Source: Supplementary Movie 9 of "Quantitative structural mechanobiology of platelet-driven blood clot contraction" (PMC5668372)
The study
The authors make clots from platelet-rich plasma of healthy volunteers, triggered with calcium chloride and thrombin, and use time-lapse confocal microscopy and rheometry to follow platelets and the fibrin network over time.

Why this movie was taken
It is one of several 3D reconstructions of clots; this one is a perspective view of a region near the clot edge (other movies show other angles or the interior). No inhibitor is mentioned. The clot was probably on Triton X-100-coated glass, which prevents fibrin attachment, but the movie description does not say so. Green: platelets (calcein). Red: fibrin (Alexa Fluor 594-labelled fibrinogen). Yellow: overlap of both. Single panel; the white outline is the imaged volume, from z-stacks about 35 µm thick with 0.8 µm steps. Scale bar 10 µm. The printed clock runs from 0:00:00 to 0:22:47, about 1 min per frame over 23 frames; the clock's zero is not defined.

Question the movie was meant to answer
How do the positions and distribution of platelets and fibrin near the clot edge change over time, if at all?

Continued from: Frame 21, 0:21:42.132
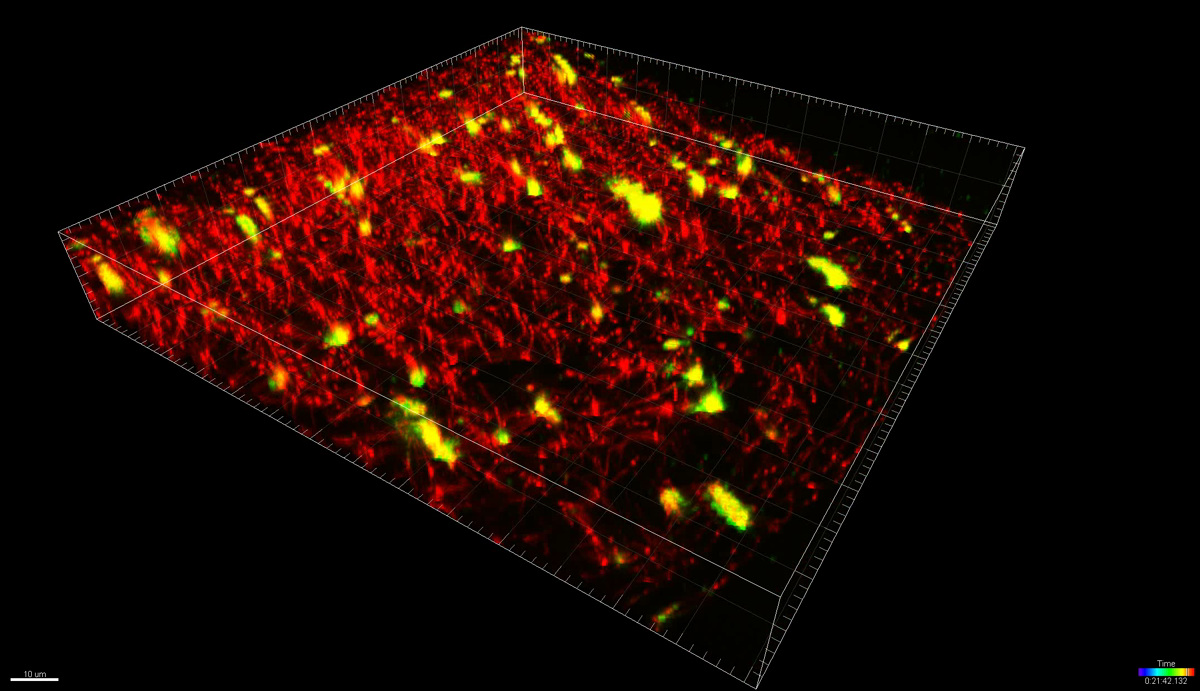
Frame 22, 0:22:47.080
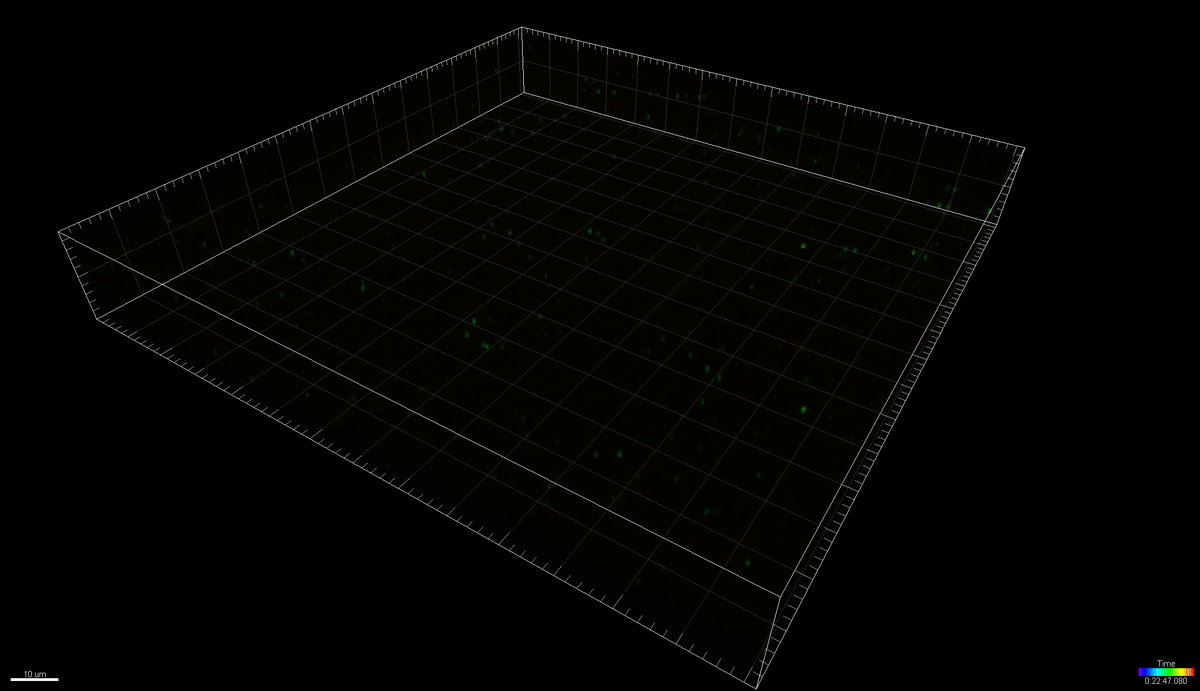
The contracting clot has probably pulled its edge completely out of the imaged volume. Within about a minute the whole fibrin mesh and every aggregate disappear, including the dense left side and the spiked aggregate at the lower face. Any anchorage holding that lower layer must therefore have been temporary. The likely sequence is slow build-up of platelet tension, growing shear over a held lower layer, then release and rapid recoil of a still-connected gel.

What remains is probably expelled serum: scattered calcein-positive specks, about a micrometre across and very dim, without obvious fibrin overlap. They could be platelet-derived vesicles, fragments or dim unattached platelets, though some may be detector noise.

Fibrinolysis or bleaching is unlikely to remove both mesh and cells this fast. A focus jump or failed scan could also blank a volume, but the space the edge had already vacated a minute earlier, in the same stack as sharp gel, looked just like this: dark, with the same dim specks. Complete retraction is therefore the better reading. The movie does not show where the gel went or whether it became denser there.

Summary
Thrombin-activated platelets pull on the fibrin mesh that holds them, and the clot shortens freely only when that pull exceeds what the mesh and its attachments resist. At 0:00 fibrin already fills the volume and platelets are mostly dispersed. By 6:30 the forked aggregate has drawn in its arms, and fibrin signal covers more of many platelets, probably because they haul fibres inward, although blur exaggerates overlap. The gel also shears from the start: by 3:15 its upper layers have moved about 1.5 µm away from the right margin while its lowest layer stays put. This creep almost stops around 9:45, then resumes with downward compaction and accelerates. By 20:37 upper platelets have moved about 5–6 µm inward and 3–4 µm down, against less than 1 µm for the lowest. At 21:42 the clot edge sweeps more than 100 µm through the volume, and at 22:47 mesh and aggregates are gone; the volume is still empty a minute later, at 23:52. The gel probably built up tension, lost an attachment and recoiled, but neither force nor detachment was seen directly.

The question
Yes, positions change, first slowly and unevenly and then abruptly. Platelets and fibrin move inward together by an amount that grows with height above a held lower layer (3:15 to 20:37), while the upper gel also sinks, bringing new platelets in through the upper face. The edge then sweeps through the volume at 21:42. Its slope in that stack is largely motion during the scan, so it should not be read as the gel's shape. The empty space already seen beside the gel at 21:42, and the second empty frame at the end, make a focus or scan failure an unlikely explanation for 22:47. Fibrin signal rises by about 20% between 0:00 and 19:32, more than half of it by 9:45, before most of the sinking. Continued assembly or bundling probably dominates early and compaction adds later. Whether retraction concentrates platelets or fibrin at the edge itself is not shown, because the gel's destination was not imaged. In other work, edge platelets feel a larger net inward pull and fibrin and platelets become enriched at the periphery [PMC7998474, PMC10449797]. Platelets crossing the volume's faces make counts unreliable here.

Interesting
1. The upper gel creeps at under 1 µm per minute, nearly stalls around 9:45, reaches about 1–2 µm per minute by 20:37 and then moves over 100 µm in about a minute. This could mean that attachments store tension and then fail. I am confident of the acceleration and less so of its cause. Varying surface adhesion, adding blebbistatin, or cutting the edge with a laser while tracking beads and force would test it.

2. Displacement grows with height while the lowest layer, including the spiked aggregate, stays put until the edge arrives. I am confident that the gel shears, but only guess that the glass holds it, since a detergent-coated surface should attach little fibrin. Fiducial beads on the glass, coatings of different adhesiveness and faster z-stacks would test this and separate compaction from focus drift.

3. Dim, micrometre-sized calcein-positive specks fill the emptied space from 21:42 and lie in new positions in each of the last two frames, without obvious fibrin. They could be platelet vesicles, fragments or unattached platelets drifting in serum. My confidence is low, because they are near the noise level. Labelling CD41 and annexin V, and running flow cytometry on the expelled serum, would identify them.

